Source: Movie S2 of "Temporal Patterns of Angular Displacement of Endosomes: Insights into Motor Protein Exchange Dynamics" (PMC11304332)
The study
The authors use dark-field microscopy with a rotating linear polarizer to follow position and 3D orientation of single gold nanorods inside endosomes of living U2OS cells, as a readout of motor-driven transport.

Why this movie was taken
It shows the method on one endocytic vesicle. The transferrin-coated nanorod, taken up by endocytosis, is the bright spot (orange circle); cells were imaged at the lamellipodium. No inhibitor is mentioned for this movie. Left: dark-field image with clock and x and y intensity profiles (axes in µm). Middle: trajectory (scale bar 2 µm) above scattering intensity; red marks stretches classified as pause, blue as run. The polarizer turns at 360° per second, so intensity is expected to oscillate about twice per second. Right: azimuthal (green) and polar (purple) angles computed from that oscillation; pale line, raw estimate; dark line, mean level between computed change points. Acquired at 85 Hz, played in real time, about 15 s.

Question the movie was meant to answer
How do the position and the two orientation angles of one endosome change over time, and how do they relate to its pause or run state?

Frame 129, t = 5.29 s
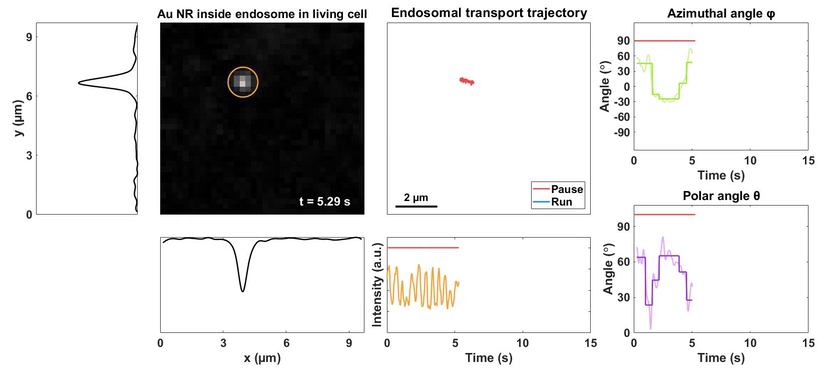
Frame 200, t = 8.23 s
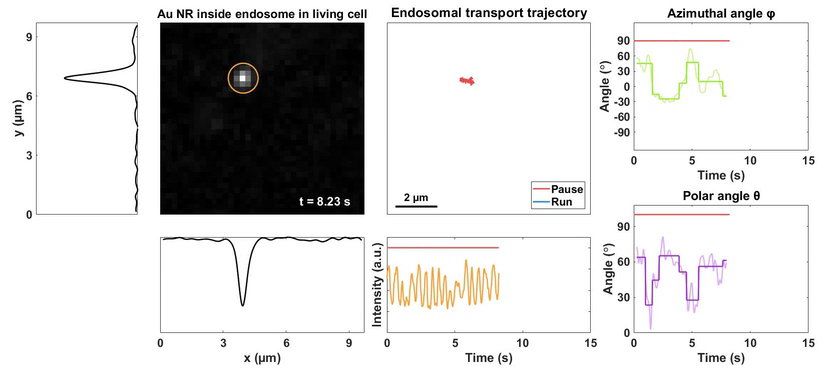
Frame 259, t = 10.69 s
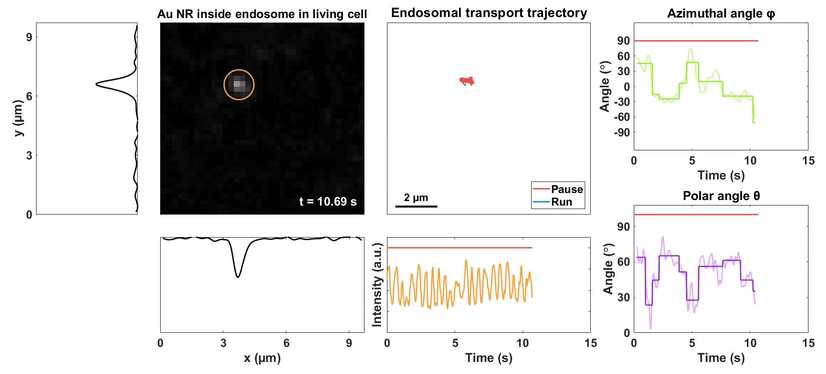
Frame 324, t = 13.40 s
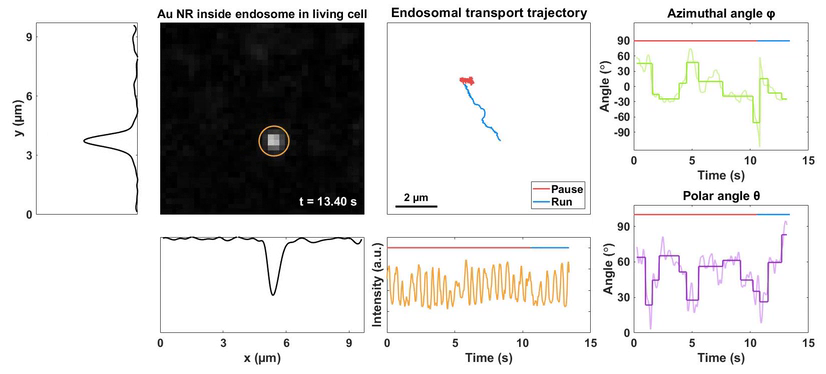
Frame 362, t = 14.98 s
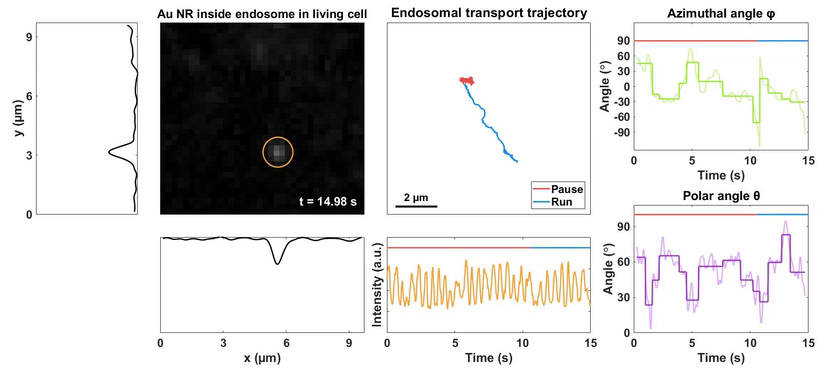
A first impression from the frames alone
A large rotation begins just before the endosome departs and continues into the run. Seen: near 10.3 s the endosome shifts about 0.3 µm and its azimuth steps from about -20° to about -70° while the state bar still reads pause; the raw azimuth then runs on past the wrap and settles near -13° after travel has begun, with the polar level falling to about 26°. The run leaves at a steep angle to the strip explored during the pause. Inference: release of a tether, or motors on another side of the vesicle engaging a second microtubule, swings the vesicle round, so rotation could be an early sign of departure. Because the rod is near upright around 11 s, a tilt over the pole is an alternative to a true in-plane half-turn, and the angle calculation spreads each estimate over a fraction of a second.

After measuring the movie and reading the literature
Endosome turns sharply about when it departs
In one recorded departure, a gold rod inside an endosome turned sharply within a few tenths of a second of the first outward movement, but which came first cannot be settled, three similar turns led to no departure, and an apparent half-turn may just be a swing out and back.

A gold nanorod inside one endosome reports how the vesicle is oriented. The first reader saw its azimuth swing from about -20° to -70° just before the endosome left, run past the wrap, and settle once travel had begun, and suggested that rotation could be an early sign of departure. There is one departure in one live-cell movie, so any claim about warning rests on 1 of 1.

The turn is real. I re-measured position and brightness in every frame and recovered the angle independently: it matches the published trace until the wrap. A rod that only stands up and returns, without turning, fits worse than one whose azimuth steps (BIC 255 v 201).

The order is not settled, and tests went both ways. With two steps the turn follows the first outward travel by 0.1-0.2 s; with three steps, a better fit, it leads by 0.07 s or is level, depending on how travel is modelled. A small sideways jog precedes both. The bar still reads 'pause' because the label is late; the paper's own speed is already rising at 10.5 s. The plotted early step lies 0.59 s before the wrap, the minimum spacing allowed between change points, so its onset is probably set by the algorithm (inference).

The half-turn is not established. Onward, opposite and out-and-back paths fit about equally, the last slightly best, and abrupt turns smear into a false half-turn. The rod ends near its earlier axis.

Nor is turning specific to leaving. Of four turns above 60°, one was followed by departure; three, reaching 66-89°, were followed by shifts of at most 0.37 µm.

The best reading is ordinary: the vesicle is pulled round as it is pulled away. What pulls is untested, since nothing in this movie labels microtubules, motors or tethers. Fig S7 shows pauses at microtubule crossings for another endosome, and Fig S8's one pause-to-run change also carries a large step at the boundary.

The paper plots this event in Fig 2 but leaves transition events out of its run and pause statistics, and Figs 1, 3 and 4 do not align rotation to departure. The nearest paper opened, from 2017, already shows a nanorod cargo making a big turn during a pause and then running, read as a probable track switch. What is left is a question, not a finding: whether turning leads travel across many departures.

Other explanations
(1) Rotation leads and forewarns departure: about 12%. For: the three-step fit, which fits better than two, puts the turn 0.07 s before stepped y travel in 98% of resamples. Against: the plain hinge removes that lead, two-step fits reverse it, the sideways jog starts earlier still, and 3 of 4 large turns forewarned nothing.

(2) True in-plane half-turn, against swing out and back or tilt over the pole: unresolved. Flexible path fits give chi2 230 (on through the wrap), 216 (out and back) and 227 (opposite way). Abrupt steps smear into a half-turn in 61-68% of noise simulations whichever way they went, being axially identical; slow ramps keep their sense. The smooth demodulated path favours going on only if the motion was slow, which is unknown.

(3) Dip to upright and return with no azimuth change: about 10%. A full dip yields a false half-turn in 79% of simulations but fits the real trace badly (BIC 255 v 201).

(4) Low polar level near 11 s partly window cancellation: likely. A constant-tilt ramp gives minima of 0.6-4.3, covering the observed 2.8. Amplitude staying at 6-7 until 11.5 s suggests some real tilt.

(5) Rod slipping inside the endosome, or focus change: about 10%. The minimum level near 14-17 argues against focus change, apart from a brief rise to 25 in the windowed fit at 10.4 s, attributable to a turn inside the window. Fig S6 shows step-like changes under a fixed polariser for coated rods and random ones for uncoated rods, supporting anchoring in general, not for this rod.

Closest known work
Nearest opened: PMC5638882 (Nat Commun 2017). A transferrin-coated gold nanorod cargo in an A549 cell 'made a big turn during a pause' (2.1-2.9 s) followed by over 5 µm of lateral travel, read as probable track switching. Same: turn at the end of a pause, then a run; same kind of probe; same idea. Differs: 5D readout with z travel before the pause, another cell line. Left as new here: only one more example, with an unresolved order.

PMC11304332 (opened; source): plots the same event in Fig 2.

Gu 2012, 'Rotational dynamics of cargos at pauses during axonal transport': seen only as a reference in PMC5638882; not found by search, not opened.

PMC9767927 (abstract only): kinesin-coated nanorods rotate while travelling in vitro. PMC12937800 (abstract opening only): pauses are motor-driven states.

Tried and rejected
Dip-only model: rejected by fit. Direction of the turn: three paths indistinguishable, out-and-back slightly best. Order of turn and travel: four model pairs, signs disagree. Hinge along the run direction gave 10.12 s, set by the sideways jog. Four to five azimuth steps still lowered BIC, so the number of steps is not unique. Turning against displacement in the pause: no relation. The movie is compressed and about 24 frames per second from 85 Hz, and the tight 10.29 s value reflects a coarse grid, so true timing error is larger. My earlier draft gave the pause turn at 1.5 s as 80° and said the endosome stayed put; the finer count gives 89° and small net shifts.

